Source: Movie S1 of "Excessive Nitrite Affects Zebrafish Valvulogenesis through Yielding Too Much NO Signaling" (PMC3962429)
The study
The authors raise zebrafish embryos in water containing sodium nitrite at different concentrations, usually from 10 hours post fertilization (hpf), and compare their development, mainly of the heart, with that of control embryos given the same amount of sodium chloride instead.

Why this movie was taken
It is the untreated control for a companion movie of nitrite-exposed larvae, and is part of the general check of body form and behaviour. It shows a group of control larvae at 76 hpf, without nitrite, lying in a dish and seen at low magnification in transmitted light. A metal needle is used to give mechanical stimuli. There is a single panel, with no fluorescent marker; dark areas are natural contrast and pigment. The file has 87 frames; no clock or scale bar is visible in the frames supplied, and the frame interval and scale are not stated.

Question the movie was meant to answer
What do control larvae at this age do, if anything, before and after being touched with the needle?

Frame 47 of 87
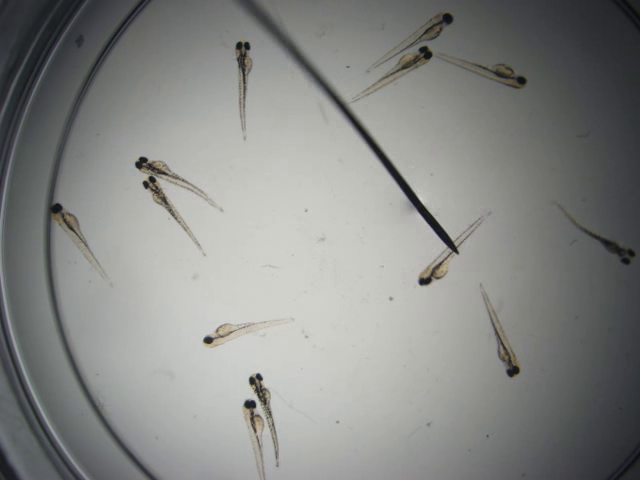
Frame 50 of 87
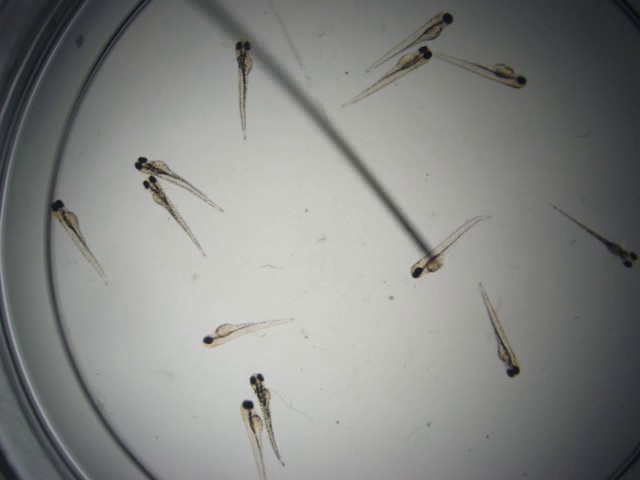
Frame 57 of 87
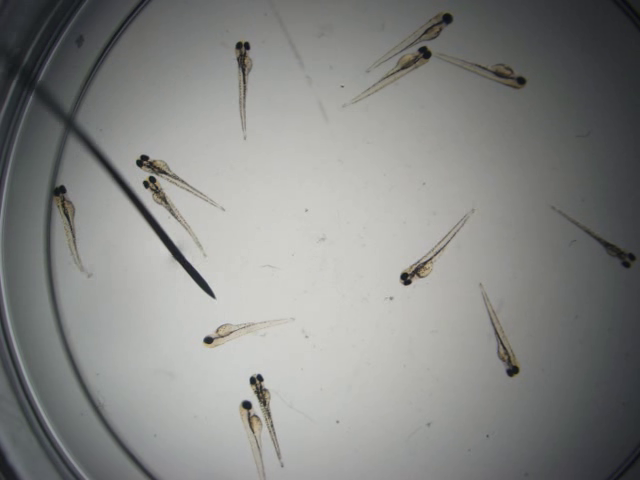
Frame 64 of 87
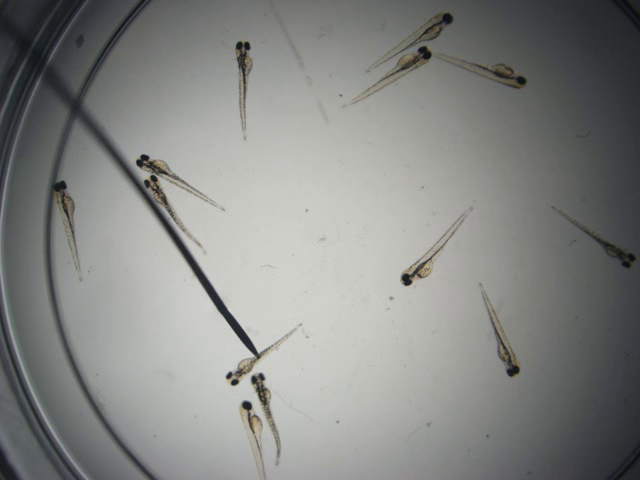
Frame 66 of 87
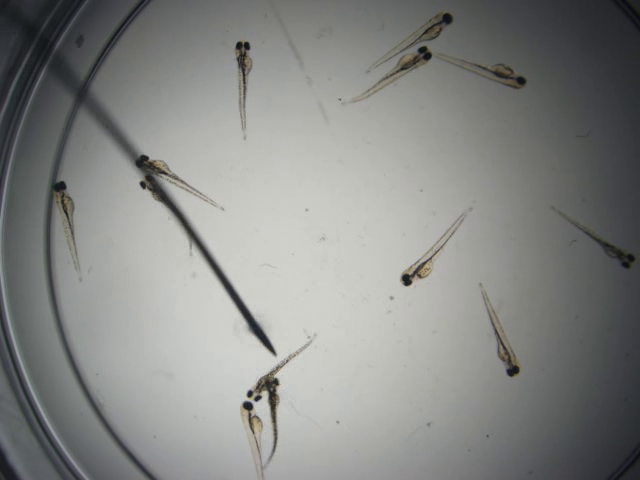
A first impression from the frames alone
Bending appears mainly at or after release of pressure, not at its onset. Seen: the pushed larva stays nearly straight while the tip presses it (about 60-66), then arches sharply in 67 once the tip has separated. The last larva is straight while shoved (81-83) and bows its tail as the tip leaves (84). The dragged larva is straight during most of its drag. Its tail starts to curve at about 48, and it swims only after the needle lifts (50-57). The notes treat these as delayed or weak touch responses. The repeated order suggests a specific alternative: sustained pressure holds motor output down and release permits or triggers it. Inference: an OFF discharge of rapidly adapting touch neurons, or rebound from pressure-evoked inhibition, could do this. In Xenopus tadpoles sustained head pressure is known to inhibit swimming. There are only three animals, one bend begins before release, and collision with neighbours and recoil of water are confounds.

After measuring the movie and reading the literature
Touched fish bend late; release effect untested
Three young zebrafish pushed by a needle bend mostly some frames after first contact, around the moment the needle leaves, but passive bending, a collision and spontaneous movement are mixed in, so the movie cannot show that letting go causes the bend.

The tests that would decide this cannot be run here: graded hold times on isolated larvae, a known frame rate, and paralysed controls. What follows is therefore a limit on the claim, not a disproof.

The first reader saw three touched control larvae stay straight under a needle and bend as it left. The order is partly confirmed: in 2 of 3 larvae the first clear bend comes at or after release. The pushed larva arches at 67, one frame after separation, and the last larva bows its tail at 84 as the tip leaves. In 1 of 3, the dragged larva, the tail curls at 48 and the body is S-shaped at 49, before the needle lifts at 50. That shape could be passive, because it was being carried and the needle swung sideways. Its measured tail bends, up to 20 degrees, fall at 51-55, after release, and it is otherwise quiet.

I first took blur of the pushed larva at 65 as movement before release. The control went against me: its trunk and tail do not blur, its head moves about as far as the needle, and an unresponsive nitrite-treated larva blurs the same way when shoved. I withdraw that argument.

What weakens the release idea is confounding. The pushed larva had just struck a neighbour. The last larva's bow is slight, brief and toward the retreating tip. One untouched larva bends beyond 10 degrees in 12 of 87 frames, so a random frame is followed by a bend within two frames 26% of the time. At least three others bend untouched. About four push-and-release events in the nitrite movie give no arch or bow. That makes simple recoil unlikely for the large arch, but says nothing on release versus onset.

The source paper says only that controls escaped at once, and the figures opened show no behaviour. The nearest paper I opened describes long, variable delays from touch to swimming in frog tadpoles, which is enough to give late bends without a release signal. Head pressure stops ongoing swimming in tadpoles, but these contacts were mostly on trunk or tail.

Seen: late bends in three larvae, two of them at or after release. Untested: whether release causes them, and any sensory or inhibitory mechanism. I think ordinary delayed touch responses mixed with passive and spontaneous bending are most likely, about 65%. Release-triggering stays possible at about 7%.

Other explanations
1. Collision: the pushed larva's head meets the dorsal neighbour at 64-65 and nears another at 66. For: timing. Against: nothing decisive. About 35% as a contributor to that one arch.
2. Passive bending by needle or water. For: the dragged larva's 48-49 shape matches drag and needle motion; the last larva's bow is small, brief and toward the retreating tip. Against: no visible bow in about four nitrite releases, though needle paths differ. About 50% for each of these two bends; it does not explain the dragged larva at 51-55 or the large arch well.
3. Spontaneous bending. For: 26% chance of a bend within 0-2 frames of a random frame in one untouched larva. Against: the dragged larva was quiet before and after. About 30% for the last larva, low for the dragged one.
4. Release-triggered discharge or rebound from pressure-evoked inhibition. For: order in 2 of 3, and in 3 of 3 if the dragged larva's 48-49 bend is passive. Against: no graded hold times; contacts mostly on trunk or tail, whereas the known Xenopus pathway is head pressure stopping ongoing swimming; a variable-delay touch response predicts the same order. About 8%.
5. Residual anaesthetic: Methods anaesthetise embryos for morphological imaging and do not say whether this movie was exempt. Cannot be excluded.

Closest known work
Nearest: PMC6292811 (opened by passages). Touch-evoked swimming in Xenopus tadpoles has long, variable delays from slow build-up of excitation. Same: movement well after contact. Differs: frog, brief stimulus, measured delays, no release.
PMC8699619 (opened by passages): head-skin pressure excites inhibitory reticulospinal neurons and stops ongoing swimming. Same: sustained pressure suppresses movement. Differs: frog, head, no release-triggered start in the passages read.
PMC4904276 (opened by passages): zebrafish touch and Rohon-Beard stimulation evoke turns; no offset response in the passages read.
PMC3343021 (search opening only): larval zebrafish escape suction by lateral line, relevant to flow from a retreating needle.
PMC6757637 and PMC2771646 are not in the open collection.
What is left as new: only an untested hint that bends fall at release in 2 of 3 zebrafish larvae.

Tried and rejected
Blur at frame 65 as proof of active movement before release: withdrawn, because trunk and tail do not blur and passive nitrite tails blur under a sharp needle. My earlier statement that an equal push gave no blur is also withdrawn: the tip step at 61-62 was about 8 px against 14 px at 64-65, although the 21 px tip step at 59-60 left the eye sharp at 59. Box-difference traces are dominated by the needle. Automatic midlines work for the right-hand larva, the dragged larva outside needle overlap and its still neighbour (within 3 deg); rejected for overlapping or edge larvae. First needle tracker locked onto a dark corner; its tip values were discarded for a check. S2 windows at 81-82 fell on empty background and are not used. No repeated frames: adjacent differences at least 0.5, brightness 131-136. Searches for release-triggered touch responses found none; a title and abstract search is weak evidence of absence.

